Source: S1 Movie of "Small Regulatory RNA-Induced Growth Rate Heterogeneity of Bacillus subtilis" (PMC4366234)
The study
The authors study the small RNA RnaC/S1022 and the transcriptional regulator AbrB in exponentially growing B. subtilis, using flow cytometry, modelling and live imaging of single cells.

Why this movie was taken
It is an example from live imaging that tracks AbrB-GFP level and growth of individual cells and their descendants. The strain lacks spo0A, which raises AbrB-GFP and makes fluorescence easier to measure, and expresses AbrB fused to GFP from the native abrB locus. Strains with zero or two chromosomal copies of RnaC/S1022 were imaged; the caption does not say which is shown. Cells were pre-cultured in M9 minimal medium with glucose and placed on agarose. Green is AbrB-GFP (brighter means more); white outlines mark the cell contours. Single panel, 40 frames. No clock or scale bar is printed; the text implies roughly 4-5 min between pictures, but the exact interval is unsure.

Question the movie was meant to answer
How do AbrB-GFP level and cell growth compare between individual cells, and how does each change over time?

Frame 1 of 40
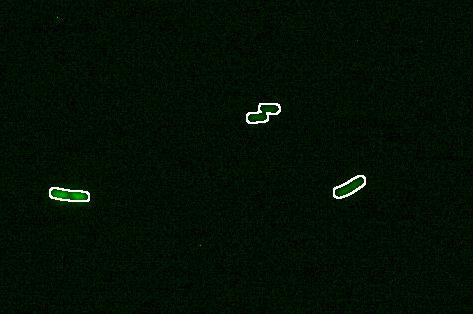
AbrB is a DNA-binding regulator that, in growing *B. subtilis*, occupies many chromosomal sites and holds back genes for later growth stages. It also represses its own gene, and Spo0A normally shuts *abrB* down as growth slows. With *spo0A* deleted, that brake is missing, so AbrB-GFP made from the native locus reports the balance between synthesis, including any effect of RnaC/S1022 on the *abrB* message, and dilution by growth. Small RNAs of this kind typically pair with an mRNA and limit its translation, but which RnaC/S1022 strain this is remains unstated. The experiment asks whether AbrB level and growth differ between cells, and whether descendants inherit those differences.

The founders already differ in AbrB: one long rod carries clearly more AbrB-GFP than the isolated curved rod or the touching pair of short cells, although all share the same genotype and medium. In the bright rod, AbrB-GFP lies in two lobes with a dimmer mid-cell gap, as expected if it is bound to two segregated nucleoids; a septum between unseparated daughters could add to the gap. The short pair are probably sisters from a recent division. Growth rates cannot be judged from a single frame, so whether AbrB level tracks growth is still open.

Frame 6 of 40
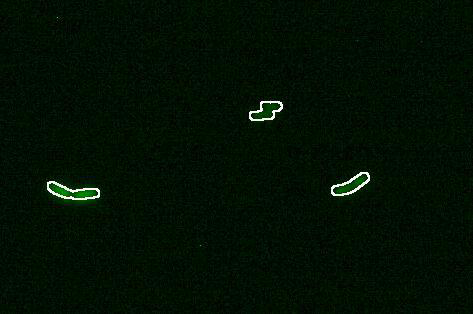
The founders are growing at different speeds, and the cell richest in AbrB is growing fastest. The bright rod lengthens by roughly a third, which at 4-5 min per picture would mean a doubling time of about an hour. The curved rod gains only about 15%. In the dim pair, one cell elongates about as modestly and its partner barely at all; the pair's joined outline at the end is a tracing error, since cells do not fuse.

AbrB-GFP in the bright rod falls by only about 10% despite that growth, so new synthesis must be offsetting most of the dilution. The curved rod brightens by roughly 15-20%, so its synthesis outpaces its slower growth, and the gap between these two founders begins to close; the dim pair barely changes. The bright rod also bends into a shallow V at its dim middle. This favours a septum already separating two daughters, which hinge at the shared wall as they elongate, though nucleoid segregation could still add to the gap.

Faster growth alone would dilute AbrB, so it cannot explain the bright cell's high level. In other work on *spo0A*-mutant cells in minimal media, higher AbrB accompanied faster growth [PMC9160880]. Here AbrB may favour growth, or both may reflect a more active physiological state. Four founders cannot decide this.

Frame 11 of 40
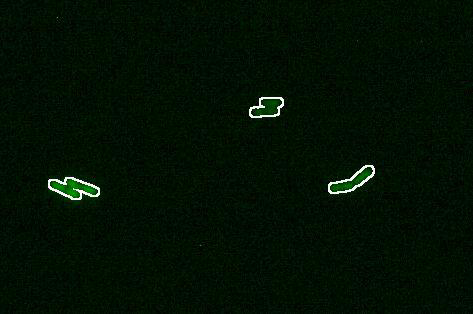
The AbrB-rich rod completes separation into two daughters, confirming that a septum already divided it. The outline resolves as two cells joined end to end at first. The daughters then pivot at their touching new poles and slide past one another until they lie partly side by side. Elongation probably drives this: wall hydrolases cut the shared septal wall, and cells pushing against agarose buckle more easily than they slide apart.

Both daughters keep similarly high AbrB-GFP, as expected when abundant, nucleoid-bound protein is shared evenly, and their continued brightness during growth means synthesis is still matching dilution. This is one generation of inheritance, too short to show how long the high state lasts.

The growth gap is narrowing. The daughters' combined length rises by about 25-30%, the curved rod's by about 20%, and it now kinks at mid-cell as the bright rod did, probably marking a new septum. In the dim pair, one cell still lags its partner despite similarly low AbrB, so AbrB level alone does not set growth rate.

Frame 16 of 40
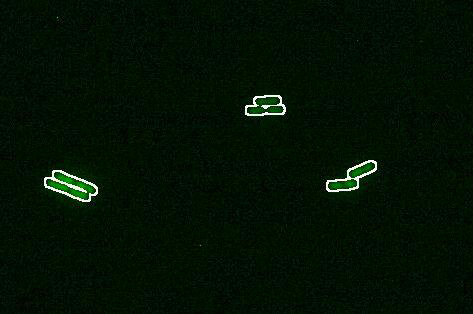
The AbrB-intermediate curved rod completes its division, confirming the septum suspected at its kink. The mid-cell bend sharpens into a notch, and then two daughters of similar length and AbrB-GFP pivot apart, still touching at their new poles. Like the bright rod's daughters, they probably sidestep because both push against agarose while the shared wall is being cut.

The AbrB-rich sisters lengthen by about a third and slide until they lie nearly fully side by side, still the brightest cells. Synthesis therefore continues to offset dilution, and the high state has lasted through most of a further cell cycle. Both poorer families brighten by roughly 15% while they grow, so their synthesis exceeds dilution and they gain on the rich family.

In the dim pair, the faster cell lengthens by roughly 30%, approaching the bright sisters' rate, and develops a dim, notched middle, probably segregated nucleoids with a septum forming. Its partner gains only about 15%, although the two remain similar in AbrB-GFP. AbrB level therefore does not by itself set growth rate within this pair, but the dim cells as a group grow faster than before as their AbrB rises. Merged outlines make the pair's lengths approximate.

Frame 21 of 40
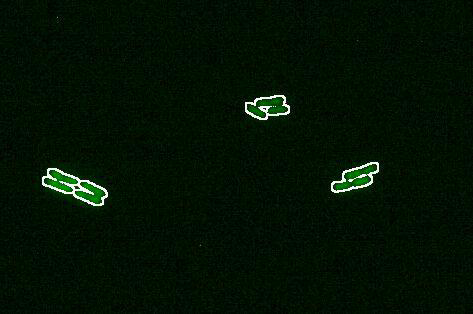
The AbrB-rich lineage completes a second round of division, with the two sisters splitting almost in step. Their paired flanks first part near mid-cell, and then both rods hinge at mid-length and resolve into four cells, still touching end to end. Combined length rises by about 30%, and this second division fits the earlier estimate of roughly an hour per doubling. Such synchrony suggests that the sisters inherited similar size and cell-cycle stage. All four cells remain the richest in AbrB-GFP, so the high state has now passed through two divisions without obvious dilution.

The intermediate daughters elongate by about 15-25% and slide partly side by side; the lower one keeps a dim middle, probably between segregated nucleoids.

In the dim family, the faster cell divides early in the interval, confirming its suspected septum, and one daughter swings away. Each branch of this family gains about 15-20% in length, so the low-AbrB cells again grow more slowly than the rich ones. Yet AbrB-GFP rises by about a quarter in all three dim cells and by about 15% in the intermediate pair, while the rich family stays level. Low AbrB is therefore not a fixed, inherited state here: the poorer cells make AbrB faster than growth dilutes it, probably approaching a common balance. Three families cannot establish how this is tied to growth.

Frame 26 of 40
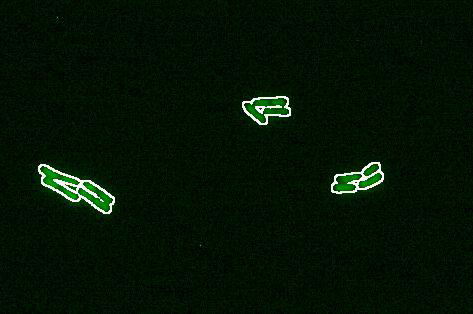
The AbrB-intermediate family completes its second division, with the sisters slightly out of step. The lower sister parts first at its dim middle, confirming that a septum was forming there, and the upper one follows about one or two pictures later. Elongation swings the new cells apart into two side-by-side pairs. All four keep broadly similar AbrB-GFP, so division again shares the protein roughly evenly, and the family's level rises by nearly 10% through the split, so synthesis still exceeds dilution.

The AbrB-rich cells do not divide. They lengthen by about 30%, as fast as before, and one pair splays into a narrow V as its members push outward. They remain the brightest at a nearly constant level, so synthesis balances dilution.

In the dim family, the two recently divided cells gain about 15-25%, and the undivided partner about 15-20%; its faintly dimmer middle may mark separating nucleoids. These cells brighten by about 20%, reaching roughly three quarters of the rich family's level. Growth thus still follows the AbrB ranking, with rich cells ahead, while the AbrB gap itself is closing. Neither observation shows which drives the other.

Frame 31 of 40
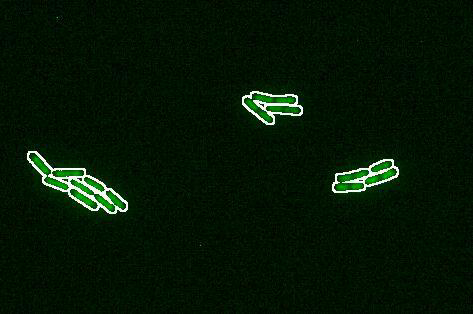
The AbrB-rich lineage completes a third round of division, with its four cells resolving into eight. The outermost cell leads, hinging at mid-length until its daughters form a wide V. The other three part soon afterward, so the cousins remain nearly synchronous. The lack of division last time was thus simply the elongation phase of the cycle. About ten pictures separate this round from the previous one, again consistent with a generation time of somewhat under an hour. The new cells stay as bright as their mothers, so synthesis is still keeping up with dilution after three rounds.

The intermediate family lengthens by about 30% without dividing, and its two pairs swing into closer alignment as they push along each other. The dim cells gain roughly a third, their fastest growth so far, and the long undivided partner now bends at mid-cell, probably at a new septum. The rich family still outgrows both, with combined length up by nearly half. AbrB-GFP rises by about 10% in the intermediate and dim families, leaving them only modestly below the rich one. The slow families therefore gain AbrB and growth rate together, which fits a shared physiological state or an effect of AbrB on growth equally well.

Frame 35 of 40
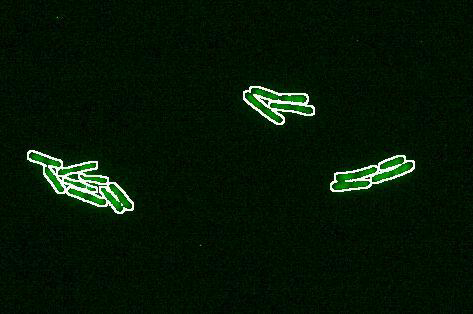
All three families are elongating, with no outlined cell separating into two. The eight AbrB-rich cells are early in their next cycle and lengthen by about 15-20%. Because they push on one another, the outermost cell swings to a shallower angle while a neighbour below it turns steeper. The two innermost cells seem to thin and dim at the end, which is probably tight tracing in the crowd rather than real shrinkage or AbrB loss.

The intermediate family lengthens by about 20-25%, mostly by sliding end to end, and should be near division if its cycle is also about ten pictures. In the dim family, cells gain roughly 25%. The long partner's mid-cell bend sharpens, strengthening the case for a septum with daughters still attached.

AbrB-GFP has stopped climbing in the poorer families and is now nearly steady in all three: the intermediate cells match the rich ones, and the dim cells sit only about 10% lower. Growth rates have become similar at the same time, with any small lead of the dim cells within the uncertainty of tracing the crowded rich family. Converging AbrB and converging growth are what a common steady state would produce, so this stretch neither argues against an association nor shows its direction.

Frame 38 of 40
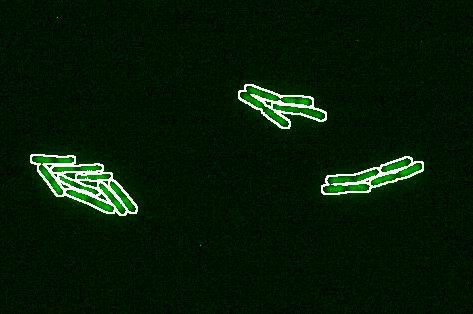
The dim family resumes division, while the intermediate family prepares to follow. In the dim family, the long partner now resolves into two cells end to end at its old bend, supporting the suspected septum. A second rod notches at mid-cell and parts by the end, while its neighbour kinks without clearly separating. All three families lengthen by roughly 20-25%, so growth again differs little between them.

In the intermediate cells, AbrB-GFP increasingly forms two lobes with a dim middle, and one rod bends there. Nucleoid segregation probably moves DNA-bound AbrB away from the division site, and septa may be forming, but no cell has separated. Their cycle therefore exceeds the ten pictures I suggested.

The AbrB-rich cells elongate without dividing and pack more nearly parallel. The innermost cells lengthen too, arguing against real shrinkage. AbrB-GFP stays steady, with synthesis keeping pace with dilution, but no clear ranking between the rich and intermediate families remains by eye.

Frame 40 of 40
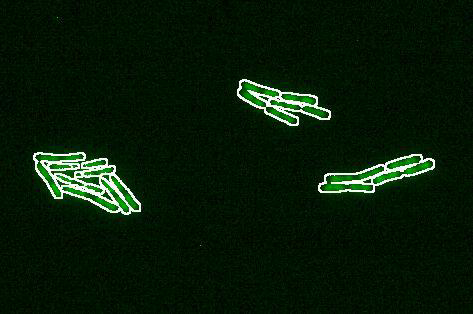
The AbrB-rich family begins its fourth round of division, now less in step. One crowded inner cell resolves into two end-to-end daughters, and the outer one tilts away. A neighbouring inner rod pinches near mid-cell, though tracing is tight there, while several siblings show only a dim middle. This comes roughly ten pictures after the previous round, so the cycle length holds, but small differences between cousins have probably accumulated.

In the dim family, the cell that kinked earlier now parts into two, supporting a septum there. In the intermediate family, one rod bends more sharply at mid-cell and two others pinch, yet no outline separates. Septa may already be closed with daughters still joined, so visible separation probably exaggerates its lag.

All three families lengthen by roughly 10-15%, and AbrB-GFP stays steady through these divisions. Overall, only the rich family held its AbrB level throughout. The intermediate and dim families, which began at about half and two fifths of that level, roughly doubled theirs and nearly closed the gap, and their growth sped up to match the rich family's. Three families therefore suggest that AbrB and growth rise together here, without showing which comes first or whether a third factor, such as recovery after transfer to agarose, drives both.

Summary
*B. subtilis* sets AbrB-GFP concentration by balancing synthesis against dilution. AbrB's repression of its own gene limits synthesis; *spo0A* deletion removes another brake. Cells in three families elongate, divide at mid-cell and share AbrB-GFP roughly evenly between daughters over about 2.5-3.3 hours. The family initially richest in AbrB separates near frames 7, 20 and 30 and begins again at frame 40, so its rounds come about 10-13 pictures, or 40-65 minutes, apart. The intermediate family divides near frames 15 and 23-26, then elongates to the end with mid-cell bends and pinches but no visible separation. The dim pair's faster cell divides near frame 17; its partner separates only around frame 38.

The rich family holds a nearly constant AbrB-GFP level, dipping about 10% early and recovering, so its synthesis matches dilution. The intermediate and dim families start at about half and two fifths of that level and climb until about frame 31, roughly doubling, before levelling off near it; until then their synthesis exceeds dilution. Total length increases about tenfold in the rich family, sixfold in the intermediate and fivefold in the dim. Over the first ten pictures their lengths double in roughly 13, 20 and 25 pictures; over the last ten, all three double in about 12.

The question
The movie answers partly. Founders differ in AbrB-GFP at frame 1. Sisters and cousins stay similar through two or three divisions, but the family differences shrink steadily and are nearly gone by frame 35. Cumulative growth follows the initial AbrB ranking (frames 1, 26 and 40), and the poorer families grow faster as they brighten. That fits an association between AbrB level and growth, and in other work on *spo0A*-mutant cells in minimal media higher AbrB went with faster growth [PMC9160880]. The movie does not give the direction: a shared physiological state could drive both. The match is imperfect, since the dim pair grew unequally with similar AbrB-GFP through frames 6-16. Three families, merged outlines, an unknown display scaling and an unstated RnaC/S1022 copy number prevent conclusions about cause or the RNA's role.

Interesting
1. AbrB-GFP and growth rise together in the slow families. These cells may be recovering from transfer to agarose at different speeds. Fairly sure of the pattern, unsure of the cause. Accumulating glow is unlikely to explain it: the far background rises only slightly, the rich family does not brighten, and the curved rod brightens while still alone. Imaging a constitutive reporter alongside AbrB-GFP, after longer adaptation on agarose, would test whether the rise is AbrB-specific.

2. The intermediate family's cells more than double in length after their second division without visibly separating, a gap of about 15 pictures, whereas the rich family's third round took about ten. Septation or wall cutting may be delayed, though several rich cells are also long and undivided at the end. In other work, SigD drives genes for separation autolysins [PMC13277317]. A SigD link here is a guess; a membrane dye plus a SigD-dependent reporter would distinguish these explanations.

3. The dim pair, probably sisters, separate their daughters about 20 pictures apart. The faster cell is slightly richer in AbrB-GFP in the first few frames, but the two are alike soon after, so AbrB level does not obviously explain the delay. Unequal birth state, pole age or stress could. Fairly sure of the asymmetry, unsure of kinship; tracking many sister pairs from birth, with nucleoid and septum markers, would test it.

